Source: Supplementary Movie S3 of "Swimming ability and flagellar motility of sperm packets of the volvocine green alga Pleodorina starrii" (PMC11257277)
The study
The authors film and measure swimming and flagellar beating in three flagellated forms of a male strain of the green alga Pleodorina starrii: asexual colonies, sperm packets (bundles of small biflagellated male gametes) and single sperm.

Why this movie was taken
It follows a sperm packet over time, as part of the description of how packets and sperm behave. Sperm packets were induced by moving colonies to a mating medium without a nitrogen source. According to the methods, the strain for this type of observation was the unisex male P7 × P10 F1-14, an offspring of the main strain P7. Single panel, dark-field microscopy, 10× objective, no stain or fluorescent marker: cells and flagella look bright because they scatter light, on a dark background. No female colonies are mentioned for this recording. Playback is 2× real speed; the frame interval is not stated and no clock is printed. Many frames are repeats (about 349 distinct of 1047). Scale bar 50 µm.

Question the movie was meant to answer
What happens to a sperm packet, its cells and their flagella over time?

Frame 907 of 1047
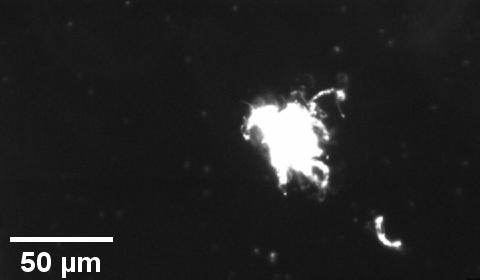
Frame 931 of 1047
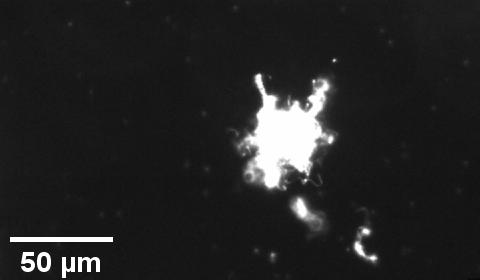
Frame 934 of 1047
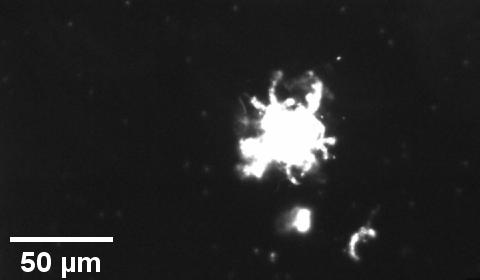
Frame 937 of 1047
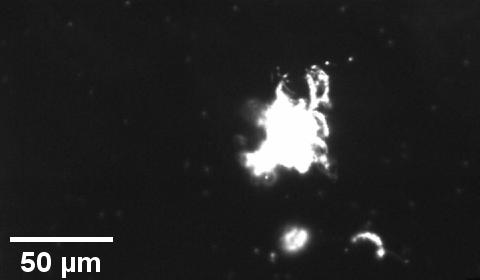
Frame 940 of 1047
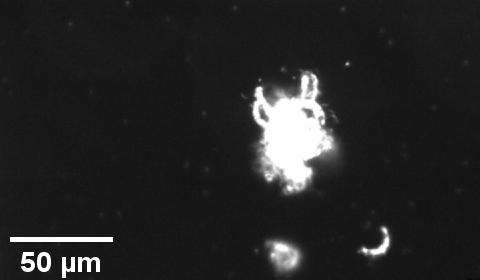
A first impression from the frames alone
Focused sperm circle or stall, while defocused sperm tend to travel more directly. Seen: the first sperm circles while sharp (about 877-970), then drifts farther while blurred (985-1021). The fourth covers about 65 µm while strongly defocused (985-1003), then slows and stays within several micrometres once sharp (1015-1045). The sharp cells at 1030-1045 also turn with little travel. Established: flagellated cells near a surface can be trapped into circles. Inference: the focal plane may lie near glass, so curvature may set the turn direction while the surface keeps cells circling. Blur could hide turns in defocused cells, and the third sperm made net progress while turning in focus, so the link is imperfect.

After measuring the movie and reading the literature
Some freed algal sperm stall in the focal plane
In one movie, two of three male cells freed from an algal sperm packet and followed in sharp focus spun or stalled, while four of six out-of-focus cells moved at 15-30 µm/s; nearness to glass is a likely but untested cause.

When this Pleodorina starrii sperm packet breaks up, freed male cells appear beside it, some sharp and some blurred. The first reader proposed that sharp cells circle or stall while blurred ones travel, because the focal plane lies near glass. The movie records neither glass position nor liquid flow, so the cause cannot be tested here.

The contrast is seen in the two cells followed at length in both states. The first spent 6.6 s sharp for a net gain of 4 µm along a 119 µm path, turning clockwise in 22 of 22 steps, once per 1.5 s. Blurred, it covered 48 µm in 3.2 s, although its first blurred second, the part free of the frame edge, gained only about 8 µm. The fourth cell approached at about 30 µm/s while blurred, then stayed within a few micrometres for 3.2 s; it tumbled and sat rather than circled. Artificial blurring did not straighten the spinning cell's path.

The rule is loose. Two of three sharp cells stalled or spun; the third, and the first cell's early stretch, progressed at 10-12 µm/s in focus. The fourth kept its speed for about 0.8 s while sharpening. Four of six blurred cells moved at 15-30 µm/s, but one stayed put and one drifted slowly.

The plane is probably near glass: compact specks stay fixed to within 0.2 µm and are not shared with Movie S1, and the 0.5 mm chamber leaves room for cells out of focus. Two cells turning in the same sense fits chiral swimming at a wall, but two cells are few. Near-wall circling is known in sea urchin sperm, and extra turning near walls in a biflagellate alga.

Two rivals remain. All four fast blurred cells go left and down, as a flow slower at the glass would carry them; the static cell and the one moving up-right argue against uniform steady flow only. And the first cell straightened and stopped steady spinning while still sharp, so a change in its own shape or beat may have freed it.

The paper says individual sperm barely propel themselves and shows one in-focus cell; in its 0.2 s movie that cell is stationary. Fig 5 shows this experiment but tracks no sperm. At most, this is a new example of a familiar wall effect, from one chamber and a handful of cells. Three-dimensional tracking with the glass located and passive beads to report flow would decide.

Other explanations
1. Liquid flow, slow at the glass and faster above (about 25%). For: 4 of 4 fast blurred cells move left and down. Against: of the 2 other blurred cells, G is static while F moves, and the earlier one goes up-right; D keeps its speed into focus. Local or changing flow is not excluded, and no off-plane passive particle was available to test it.

2. A change in the cell itself, in body bend or beat, sets both turning and departure (about 20%). For: A straightens while sharp, before leaving (1 of 1 departures by a spinning cell). Against: does not by itself explain why D remains in the plane.

3. Adhesion to glass, a possible form of the best explanation for D: nearly fixed (sd 0.8 and 1.5 µm, 1029-1047), sometimes foreshortened. Against for A: its centre circles and it leaves.

4. Blur or tracking artefact, or chance in so few cells (about 5%). The blur control argues against blur; chance cannot be excluded with 3 sharp and 6 blurred cells.

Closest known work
Nearest opened paper: PMC8249298 (passages). Sperm accumulate at boundaries, and sea urchin sperm circle in a plane near a surface, possibly because the beat is held in a plane; human sperm do not. Same: circling of sperm near a wall. Differs: one-flagellum animal sperm, 3D holography.

PMC9586295 (opened, passages): the biflagellate alga Heterosigma turns sharply more often near walls. Same: wall-dependent turning in a flagellated alga. Differs: vegetative cells, measured wall distance, no sustained spin in the passages read.

PMC11257277 (opened): source paper; single sperm barely propel themselves.

PMC4667638, PMC12423643, PMC7582954 (search results only, not opened): mammalian sperm at surfaces, microbial surface dwell times, Dunaliella stuck to glass.

Left as new: only the example itself, spinning or stalling in 2 freed Pleodorina sperm that moved farther when defocused. Searches found no other paper on single volvocine sperm near surfaces; coverage is limited to titles and abstracts of open papers.

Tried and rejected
- Blur as cause of straight tracks: rejected by the synthetic blur control.
- Repeated frames as cause of stalls: rejected, no identical odd frames.
- Specks as shared camera dirt: not supported.
- Uniform steady flow: unlikely, because G is static and an earlier blurred cell moves the other way; local flow stays open.
- Automatic tracking of F failed in the last run; positions by eye used. G's automatic region was clipped by the packet mask, so its stillness is approximate.
- A faint ring near (315,185) px at 1019-1047 gave unstable centroids; not used or counted.
- Turning sense of A before frame 925 is noisier (29 of 31 steps agree over 905-971).
- Defocus was not converted to height: side of focus and calibration are unknown.

